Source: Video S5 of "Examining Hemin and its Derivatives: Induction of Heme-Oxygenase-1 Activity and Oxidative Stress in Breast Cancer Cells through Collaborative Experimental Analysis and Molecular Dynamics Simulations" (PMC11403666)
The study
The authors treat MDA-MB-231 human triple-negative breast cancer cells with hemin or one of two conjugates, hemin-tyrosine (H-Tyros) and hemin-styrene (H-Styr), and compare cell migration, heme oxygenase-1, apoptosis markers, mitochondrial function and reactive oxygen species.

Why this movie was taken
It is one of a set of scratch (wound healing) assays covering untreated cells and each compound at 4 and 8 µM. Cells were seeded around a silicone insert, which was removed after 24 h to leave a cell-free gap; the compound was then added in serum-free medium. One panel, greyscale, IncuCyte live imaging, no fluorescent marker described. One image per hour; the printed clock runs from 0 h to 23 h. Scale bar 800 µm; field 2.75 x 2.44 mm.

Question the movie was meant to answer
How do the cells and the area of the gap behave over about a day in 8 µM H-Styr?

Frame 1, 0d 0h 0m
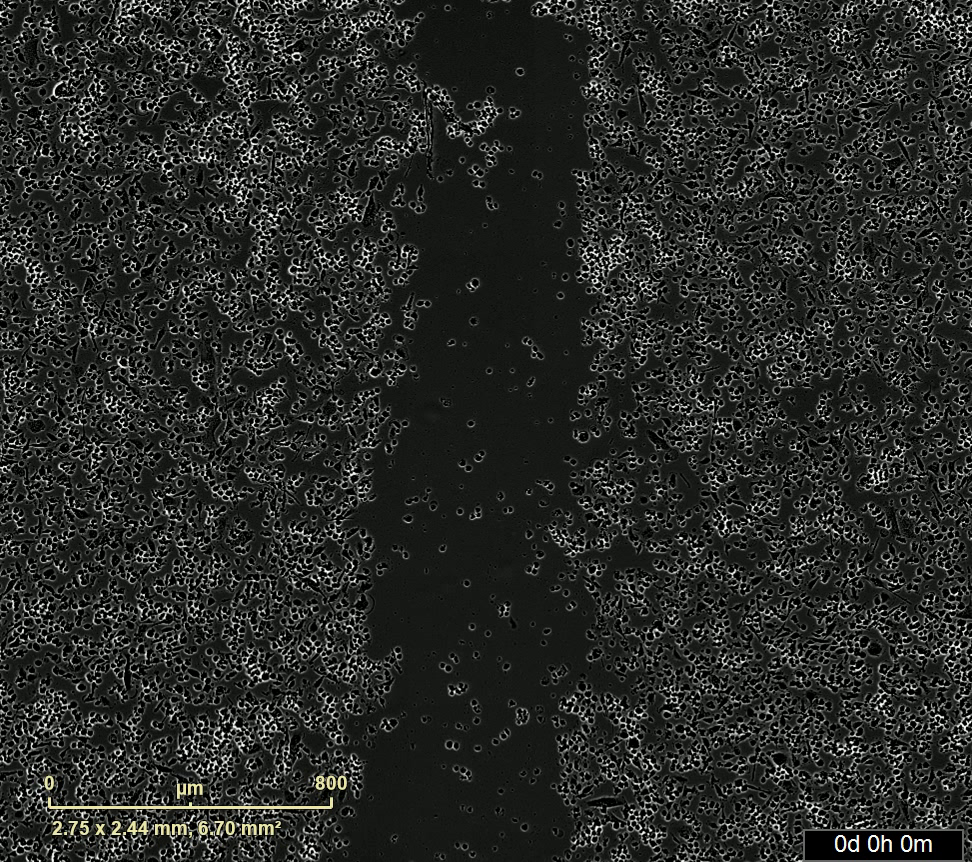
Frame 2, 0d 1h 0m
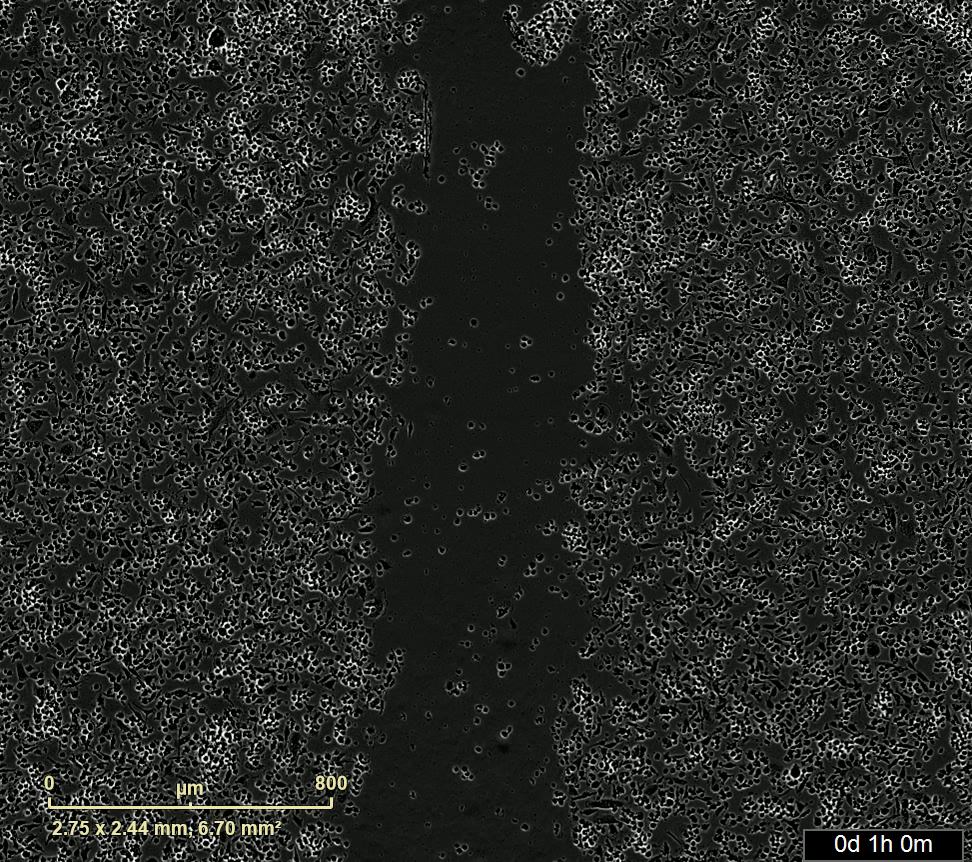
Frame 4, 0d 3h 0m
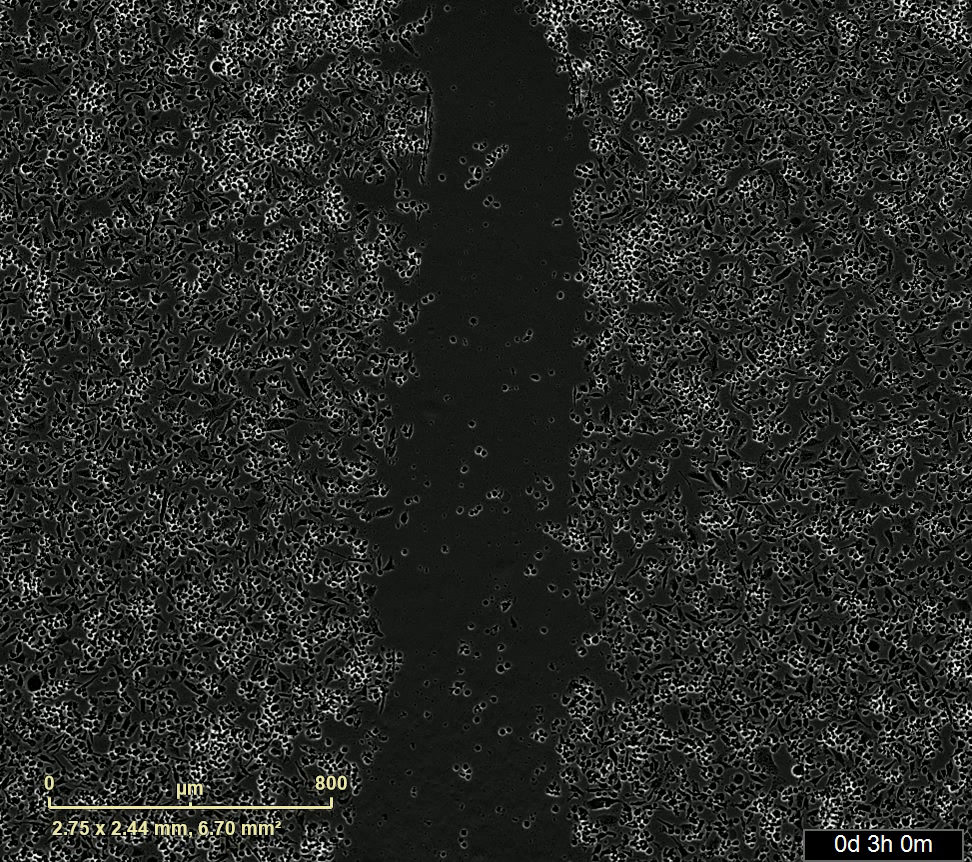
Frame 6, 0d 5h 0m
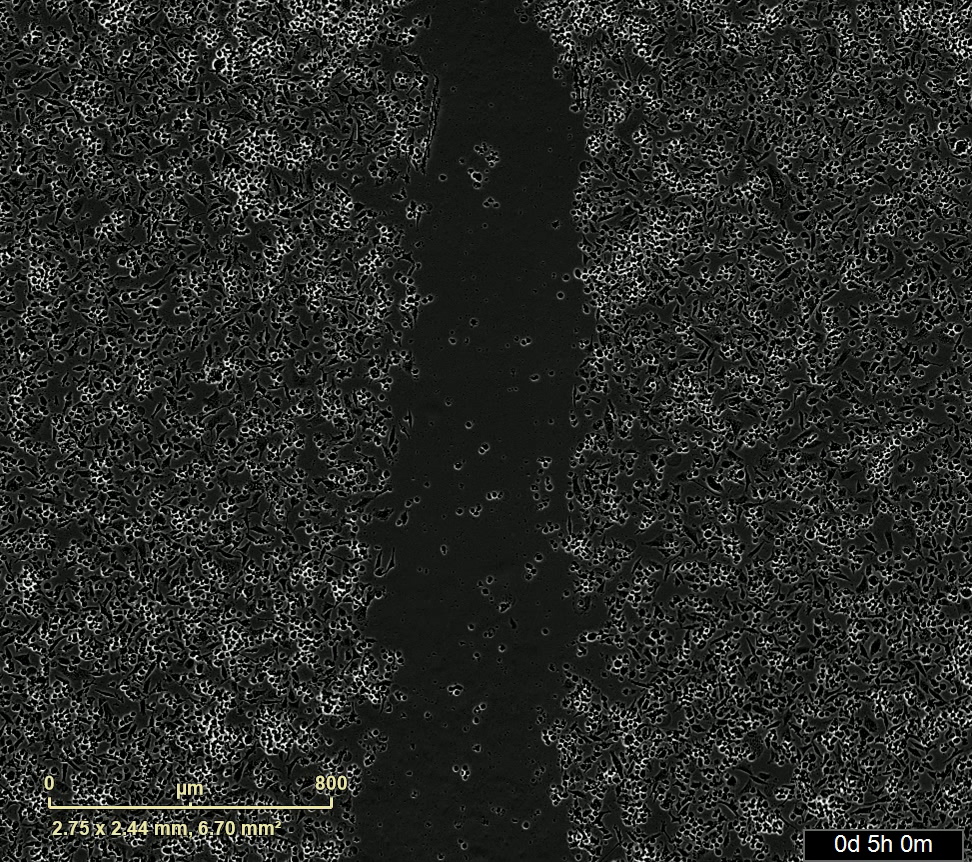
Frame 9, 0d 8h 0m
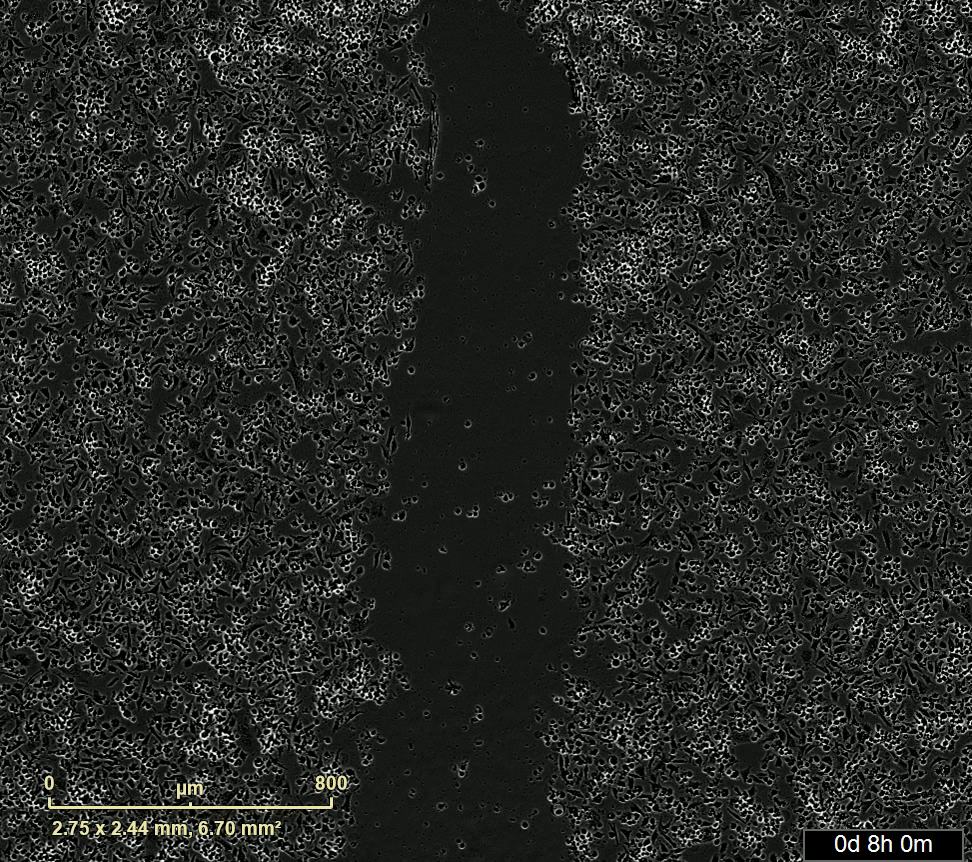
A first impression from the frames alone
Cells spread briefly in H-Styr, then stop moving in place without closing or clearly retracting. The frames show more spindles between the round clusters by 3-5 h. Elongated outlines were measured at about 16% at 5 h and 10% by 14 h. Mean gap width is about 490 µm at both 1 h and 23 h, and the similarity of hourly images rises from about 0.26 to 0.67, against about 0.2 in untreated cells. A specific loss of traction or polarity should leave cells rearranging inside the sheets, but here that movement stops too. Inference: a delayed loss of viability or energy supply follows recovery from handling. Halting without mass detachment or sheet contraction is notable, because dying cells often round up and lift off. Slow energy failure, or adhesions and cortex stiffened by hemin-driven oxidation, might hold cells in place; both are guesses.

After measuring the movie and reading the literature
Some cancer cells blister as the sheet slows
In one well of breast cancer cells given a high dose of a hemin-styrene compound, movement slows over a day while a few cells at the gap's edge grow clear blisters, which suggests, without a death stain to prove it, that the gap stays open partly because cells are dying in place.

Untested first: these files hold no death stain, ATP readout, washout or second scratch well at 8 µM H-Styr. Death and its cause are inferences from one well.

The first reader saw cells spread, then stop without closing the gap. The gap is 426-436 µm at 1-2 h and 441 µm at 23 h; untreated cells narrow theirs from 369 to 278 µm. Spindles increase to about 6 h and then decline, while in untreated cells they increase. After shift correction, hour-to-hour similarity climbs from 0.16 to 0.52; the six other scratch movies end at 0.14-0.21. So strong slowing is 1 of 7. 'Stop' is too strong: similarity rises gradually from the start, and late frames still change over 2-6 h. Non-closure alone is not special, because both H-Tyros wells and 8 µM hemin also fail to close while still moving. Defocus is unlikely: static specks stay sharp, and blurring untreated frames does not reach 0.52.

The first reader missed balloons. From about frame 12, roughly 2-4 margin cells per enlarged crop carry clear blisters about as wide as the cell, and bodies become granular. This is an eye estimate of a minority; the interior is too dense to score. I saw none in the untreated crop, but ring-like bodies occur in 8 µM hemin and one in 4 µM H-Styr. Large blebs on swollen, attached cells are the described picture of lytic death (PMC6994697), so staying attached is expected.

The paper offers a candidate cause: 8 µM H-Styr cuts oxygen use within minutes and nearly abolishes ATP-linked respiration, unlike hemin or H-Tyros (Figure 4). This supports the first reader's energy-failure guess without testing it; spindles increasing for hours afterwards fit poorly unless glycolysis carries the cells. The oxidation guess is weakened, since the hemin well has most DCF signal and keeps moving (Figure 5). Membrane damage or lipid peroxidation stays open.

Replication is thin. The other 8 µM H-Styr movie, dye-loaded and at higher magnification, rounds up and opens holes late, but similarity stays at 0.21-0.23 until frame 18 and reaches only 0.28.

The paper plots wound area (Figure S2c) and calls the dose cytocompatible; I found no mention of blebbing or death in these wells. Oncosis after ATP loss is known, including in triple-negative breast cancer lines (abstracts). What remains is a caution: in this well an open gap is poor evidence of a specific migration block.

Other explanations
For the slowing of the whole sheet:
1. Living cells slowed by energy shortage, with death in only a few, ~15%. For: similarity rises before balloons; few balloons counted; Figure 4. Against: rims fade and bodies become granular widely.
2. Apoptosis then secondary necrosis, ~15%. For: cleaved PARP-1 rises with H-Styr (text). Against: cleaved caspase-3 falls; no obvious detachment phase.
3. Poor well or serum starvation, ~10%. For: one well, many loose cells, ragged margin at start; slowing already under way at frames 2-6. Against: six other wells in the same assay do not slow like this.
4. Adhesions and cortex stiffened by oxidation, living, ~5%. Against: 8 µM hemin has far more DCF signal and keeps rearranging (0.21 against 0.52).
5. Focus, drift or compression, or mislabelled video, ~5% together. Against: specks, spectrum, shift correction, blur control; supplement list and scratch text agree on H-Styr.
Different cause of the same death: direct membrane damage or lipid peroxidation by the hydrophobic porphyrin. Open; low bulk DCF signal argues only weakly against it, since DCF does not report lipid peroxidation and leaking cells lose dye.

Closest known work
Nearest opened: PMC6994697 (passages): label-free lytic death, large blebs and swelling in adherent cells. Same morphology; prostate lines, other drugs, no wound assay. 
PMC11403666 (source, opened in part): same cells and dose; reduced closure and near-abolished ATP-linked respiration; not the balloons or slowing. What is left as new: only that a scratch well at this dose shows probable lytic death and gradual slowing.
PMC11322923 (not opened, abstract): oncosis with swelling, blebbing and ATP depletion in triple-negative breast cancer lines; different drugs, via TRPM4.
PMC3513597 (not opened, abstract): ATP depletion leading to oncosis.
PMC8167089 (not opened, abstract): ferroptotic pores and bursting.
PMC12794464 (not opened, abstract): hemin destroys platelet membranes by ferroptosis.

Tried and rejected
Defocus: unlikely. Stage drift up to 16 px: removed. Duplicate frame 25: excluded. Complete stop: rejected, similarity decays with lag. Stiffened cortex: disfavoured. Gap mask failed on main frames 1 and 8 (267-272 µm; loose cells bridging), not used. Elongation segmentation is crude in dense sheets, direction only. First similarity script returned nothing, rerun as; viewing the 8 µM H-Tyros movie failed, seen instead through a check.
Against my reading: few balloons, uncounted in the interior; slowing precedes clear balloons; weak late slowing in the DCF well; ring-like bodies in 8 µM hemin and one in 4 µM H-Styr; non-closure also in wells that keep moving; gap specks rise 158 to 371 in main, but also 88 to 242 in 8 µM hemin and 258 to 438 in 4 µM hemin, so they are not evidence of death; smoothing does raise similarity somewhat.

